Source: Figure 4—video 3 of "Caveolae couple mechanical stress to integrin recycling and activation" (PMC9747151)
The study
The authors compare mouse embryonic fibroblasts (MEFs) with and without caveolin-1 (Cav1), a protein needed to form caveolae, which are small plasma membrane invaginations. They ask how caveolae and integrins, the receptors that attach cells to the extracellular matrix, interact when cells are mechanically stressed.

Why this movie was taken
It is the untreated recording of a wild type (Cav1WT) MEF before hypoosmotic treatment; the same cell is filmed during treatment in a separate movie (video 5). The cell expresses β1-integrin fused to GFP (green). Imaging is by total internal reflection fluorescence (TIRF) with a 100x objective and 488 nm excitation, so only GFP within roughly 100 nm of the coverslip is lit. Single panel, no labels, clock or scale bar. The methods give 300 ms per frame for acquisition; the file has 171 frames but only about 44 distinct ones, so the real time per file frame is uncertain.

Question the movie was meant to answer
How does the β1-integrin-GFP signal near the coverslip behave over time in a wild type cell before any osmotic change?

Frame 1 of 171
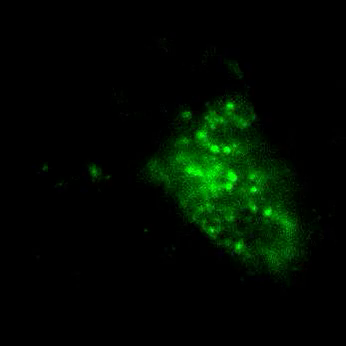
This fibroblast holds its matrix through β1-integrin, which pairs with an α subunit to bind matrix outside the cell and couples to actin inside through talin and other adaptors. Work in other cells shows that the receptor diffuses in the membrane, clusters into adhesions, and is continually endocytosed and recycled in vesicles. Caveolae, built with Cav1, flatten under tension and release spare membrane, and can also influence integrin traffic. This wild type cell has Cav1, so its resting integrin behaviour is the baseline against which its later hypoosmotic swelling will be judged.

At the start, β1-integrin is spread across the ventral membrane as a diffuse pool, with compact bright spots concentrated through the cell body and near its margins. Most spots are rounded rather than the long, radially aligned streaks of mature focal adhesions, so many are probably integrin-carrying endosomes or recycling vesicles close to the coverslip, though small adhesion clusters could look the same; motion should help separate them. Dimmer areas between them hold less integrin or lie where the membrane arches away from the evanescent field. Faint isolated patches beyond the main footprint may be contacts of thin protrusions or left-behind membrane. One frame cannot show turnover.

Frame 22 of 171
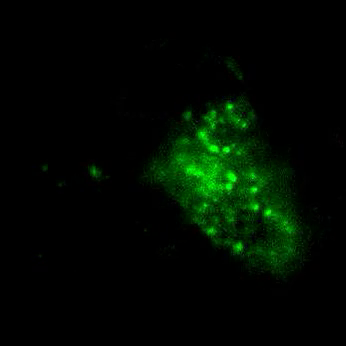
The cell keeps most of its β1-integrin clusters in place over this interval: the brightest spots in the cell body, the arc of spots toward its narrower end and the patches beyond its margin all hold position. These clusters are therefore anchored or confined on this timescale. That weakens my earlier lean toward freely moving vesicles and leaves small adhesions, tethered or docked endosomes, or stable membrane clusters as candidates. Stable position does not exclude exchange, since individual receptors could enter and leave a cluster unseen.

A few dimmer spots are less steady. One beside the darker area becomes more compact and brighter by the end and shifts slightly, and the small puncta along the nearby margin alter their pattern. Vesicles moving locally or shifting a little in depth could probably do this, but the changes are close to frame-to-frame flicker. The diffuse ventral pool and cell footprint are essentially unchanged, so there is no sign of net integrin gain, loss or detachment.

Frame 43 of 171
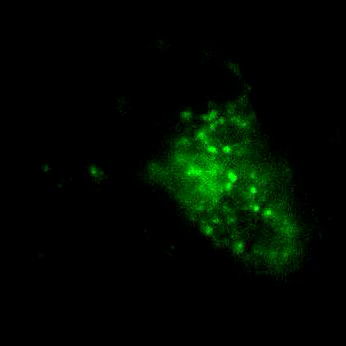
The cell loses individual β1-integrin clusters from the coverslip zone while keeping most of the others. At its narrower end, one bright spot fades steadily through most of the interval, moves little while it is still distinct, and is nearly gone by the end. A weaker spot beside the row of clusters on the far side of the cell body also dims. Nearby clusters stay bright and in place, so bleaching or focus drift alone would not explain this. Probably an integrin-carrying vesicle moved deeper, out of the evanescent field, or a small cluster dispersed or was internalised; the signal cannot separate these.

The dim region in the broader end grows and darkens, its most marked expansion so far: its darkest part roughly doubles in area while the membrane signal just outside it changes little. Either the ventral membrane is lifting off the coverslip there, perhaps over something pressing down or pushing in, or integrin is being cleared from it.

Faint signal now appears between the narrower end and the outlying patch beyond it, which favours a thin protrusion or retraction fibre over detached membrane there. The overall footprint is maintained, with local turnover or depth changes within it.

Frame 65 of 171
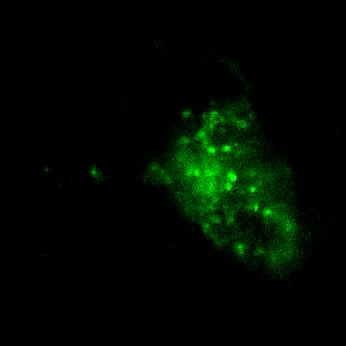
The cell gains β1-integrin at one site near the coverslip while losing it at others. Along the outer edge of its broader end, where a weak spot had shown briefly near the start, a spot emerges again from the diffuse membrane signal, brightens, and is still there, though softer, at the end. No spot is seen travelling in, so probably a vesicle came down into the evanescent field or receptors clustered locally; fusion with the membrane is not shown. Meanwhile, a cluster on the opposite margin spreads and dims early, and a weak spot beside the row across the cell body blurs away.

The dim region goes on darkening relative to the membrane around it, so the lifting or clearing of integrin there is sustained, and slow compared with the flicker of single spots. The strongest clusters barely move, including the bright pair in the cell body, which supports anchoring or confinement. The slight dimming of the ventral pool and of the outlying patches together looks like bleaching, which cannot explain the new spot or a dim region that darkens faster than its surroundings. The footprint holds.

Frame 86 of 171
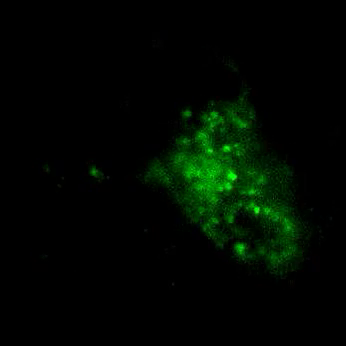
The cell shifts β1-integrin between neighbouring sites near the coverslip, and one of its strong original clusters starts to give way. Beside the dim region, two adjacent clusters change in opposite directions: the one nearer the cell centre becomes brighter and more compact, while its partner, once the brighter, fades gradually into the band of membrane signal. Bleaching or whole-cell focus drift cannot explain both. No signal is seen passing between them, so these are probably separate changes in vesicle depth or receptor clustering, though unseen exchange is possible.

In the bright pair between the cell body and the narrower end, one member dims and shrinks while creeping away from the other, which stays still and keeps its brightness. This is a slow displacement of one structure, not drift of the cell. It could be a vesicle being moved or a cluster dragged by membrane or actin flow; neither is labelled. A third cluster, inward from the pair beside the dim region, also weakens and ends as a faint smear, through dispersal or a move deeper; no brief flash with outward spread suggests fusion.

The dim region darkens further and becomes sharply bounded. The brightest cell-body cluster holds position, but it is too bright for its intensity to be read.

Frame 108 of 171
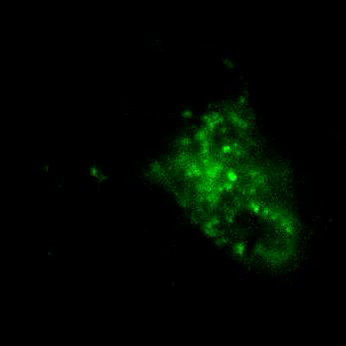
The cell loses one of its strong original β1-integrin clusters. The dimming member of the pair between the cell body and the narrower end keeps creeping away from its partner, and by mid-interval merges into a soft streak of membrane signal. Its partner keeps its place and brightness, so this is a local loss. The cluster may have dispersed into the membrane, been internalised, or moved out of the evanescent field as it was carried.

Beside the dim region, a short streak just inward of the bordering clusters breaks up and is lost in the diffuse pool. Farther along the same border, the outer clusters brighten and join into a more continuous band. On the opposite margin, separate puncta give way to a hook-shaped group that persists to the end. Losses and gains this close together argue against focus drift or bleaching alone. Probably receptors are regrouping in the membrane, or vesicles or membrane folds are changing height; the signal cannot tell which.

The companion of the brightest cell-body cluster is slightly dimmer, little more than the general fade. The outlying patch beyond the narrower end becomes more compact, and another, beyond the side protrusion, gains a short tail, perhaps through closer contact of thin processes. The overall footprint is unchanged.

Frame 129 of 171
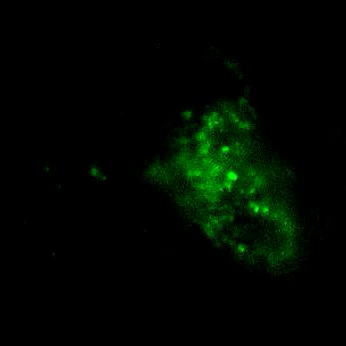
The cell continues to redistribute β1-integrin among sites bordering the dim region, and the band reported there last time proves short-lived. Its outer clusters soften by mid-interval into diffuse membrane signal, while the second cluster from the inner end sharpens later, leaving a distinct pair beside the persistent inner one. These opposite changes again favour local clustering or depth changes over bleaching, and no spot is seen travelling between the sites. On the opposite margin, the hook-shaped group breaks into a smear, so it was a temporary arrangement, probably of membrane clusters or vesicles, rather than a maturing adhesion.

The outlying patch beyond the narrower end loses its compact form and stretches into a faint line aimed at the cell. This strengthens the case for a thin protrusion or retraction fibre, probably touching the coverslip along more of its length. The brightest cell-body clusters and the overall footprint persist, so resting turnover remains local.

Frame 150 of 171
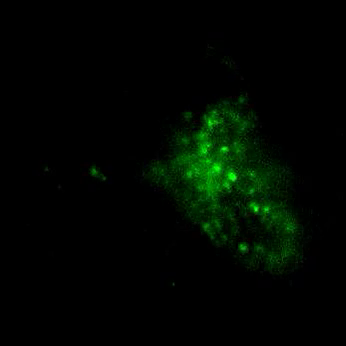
The cell builds a new β1-integrin focus near the coverslip, in the densest part of its diffuse pool and next to the brightest cell-body cluster. A weak concentration is visible by mid-interval, then tightens and brightens over several frames without changing place, becoming one of the strongest spots by the end. Its neighbour keeps its position and most of its brightness, so a general focus change is unlikely. No spot is seen travelling in along the coverslip. A vesicle probably approached from deeper in the cell, or receptors gathered locally; the gradual rise without an outward-spreading flash gives no evidence of fusion.

A fainter spot also appears late beside the persistent cluster at the lower border of the dim region. Meanwhile, the thin process beyond the narrower end loses signal, through bleaching or weaker contact, so its extended contact was not sustained. The pair bordering the dim region and the overall footprint persist, so gains and losses remain local.

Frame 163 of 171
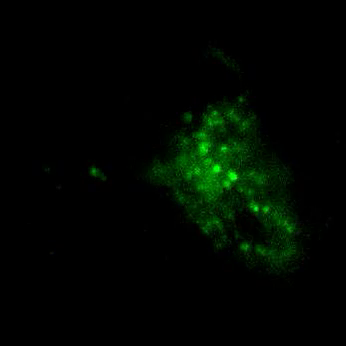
The cell keeps its newest β1-integrin focus in place beside the brightest cell-body cluster. The focus goes on strengthening as the diffuse signal around it softens, so it is more than a brief flicker. Probably a vesicle has docked near the membrane or receptors have gathered more tightly; with no elongation along an adhesion axis, nothing shows a maturing focal adhesion. The brightest cluster's companion stands out more clearly again by the end, within the flicker it has shown throughout.

The dim region reaches its darkest state so far, with almost no integrin signal left at its centre, while the membrane around it fades far less. Lifted membrane or local loss of integrin still fits better than bleaching. At its lower border the long-lived cluster weakens and shifts slightly toward the broader end, and the faint spot beside it extends into a band. The pair at the upper border persists. A spot at the far edge of the dense pool disperses, and the puncta on the margin opposite the dim region blur into a short arch.

The thin process beyond the narrower end regains signal as a continuous line. Its earlier dimming was therefore not simply bleaching, and varying contact or height above the coverslip is more likely. The footprint is unchanged.

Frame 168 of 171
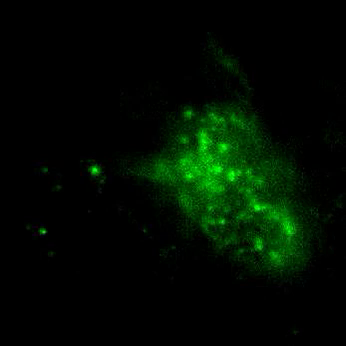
The cell shows more β1-integrin signal almost everywhere near the coverslip in one image step, and the image does not change again. The diffuse pool, the side protrusion, the thin process and the outlying patches brighten together, reversing the slow fade that came before. Delivery by recycling vesicles is unlikely to raise separate structures at once, so a gap or restart in the recording, or a change in illumination, focus or display, is more likely. This is not evidence of integrin recruitment or spreading.

The rise is uneven. The dense pool gains about a third and the broader end about doubles, while the dim region fills in almost completely. The brightest cell-body cluster, already near the camera or display limit, keeps its place but stands out less, as does the newest focus. A deeper or differently aimed evanescent field would favour membrane lying farther from the coverslip in this way, but return of membrane or integrin to the dim region during a gap would also fit. The thin process now looks like the edge of a faint broader sheet, so it is probably part of a thin protrusion.

The inner cluster at the upper border of the dim region persists as its partner merges into a band. The lower-border cluster is nearly lost, while its neighbour toward the broader end is now bright. The cluster pattern changes about as much in this step as over roughly the previous twenty images, which makes a time gap plausible. The earlier frames remain the safer baseline.

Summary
This wild type fibroblast holds β1-integrin in two forms near the coverslip: a diffuse ventral pool and compact, mostly rounded clusters. The clusters are probably a mix of small adhesions and integrin-carrying vesicles. In other cells, integrins gather in adhesions and cycle through endosomes [PMC5603536], giving both forms.

Most clusters stayed in place through frame 22. By frame 43 a bright spot at the narrower end had faded, and the dim region in the broader end had begun to grow and darken, a trend that reached its extreme at frame 163. Between frames 65 and 108 one strong cluster between the cell body and the narrower end dimmed, crept away from its still neighbour and was lost. Sites around the dim region and on the opposite margin brightened, merged or dispersed, often in opposite directions. A new focus formed beside the brightest cell-body cluster by frame 150 and strengthened to frame 163. Meanwhile the diffuse pool faded smoothly by about a third. At frame 168 nearly all structures brightened in one step, probably from a time gap or imaging change. The file holds 40 distinct images; at 300 ms each they would cover about 12 s, but this is uncertain.

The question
Before osmotic change, the pattern of β1-integrin-GFP is broadly stable, with local gains and losses among clusters that mostly stay in place, but its brightness is not constant. The smooth fade through frame 163 also affects the outlying patches, so bleaching is the likeliest main cause; slow net loss of integrin cannot be excluded. Another untreated wild type cell (video 4) faded by only about 7%. The dim region darkens much more than its surroundings, so bleaching alone does not explain it. No fast directed runs, elongating adhesions or clear fusion flashes were seen, although one cluster crept by about its own width before vanishing.

The movie answers the question partly. It shows a usable resting pattern in one cell, but cannot separate vesicle movement in depth, receptor clustering and membrane height, nor give rates without a secure time base. The jump at frame 168 should be left out of the baseline, and a comparison with treatment (video 5) must allow for the fade.

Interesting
1. Neighbouring clusters differ in stability: one member of a bright pair creeps away and is lost by about frame 103, while the other stays in place to the end. They may be different structures, such as an endosome and an adhesion. The difference is clear, their identities are not. Two-colour TIRF with paxillin, Rab11 or EEA1, plus FRAP, would test this. The brightest cluster is at the display limit, so its steady intensity says little.

2. The dim region expands and darkens from about frame 22 to 163 and is filled in at 168. The membrane may arch away there, or integrin may be cleared. The darkening is clear, its cause is not, and the filling comes only with the global jump. A membrane dye with interference reflection microscopy, or multi-angle TIRF, would separate height from integrin density.

3. The thin process beyond the narrower end fades by frame 150, returns by frame 163, and looks like the edge of a faint sheet at 168. A thin protrusion may be varying its contact with the coverslip; the outlying patches beyond the side protrusion may be related. Confidence is moderate for the process and low for the patches. Longer imaging with membrane and actin markers would show whether they connect to the cell.

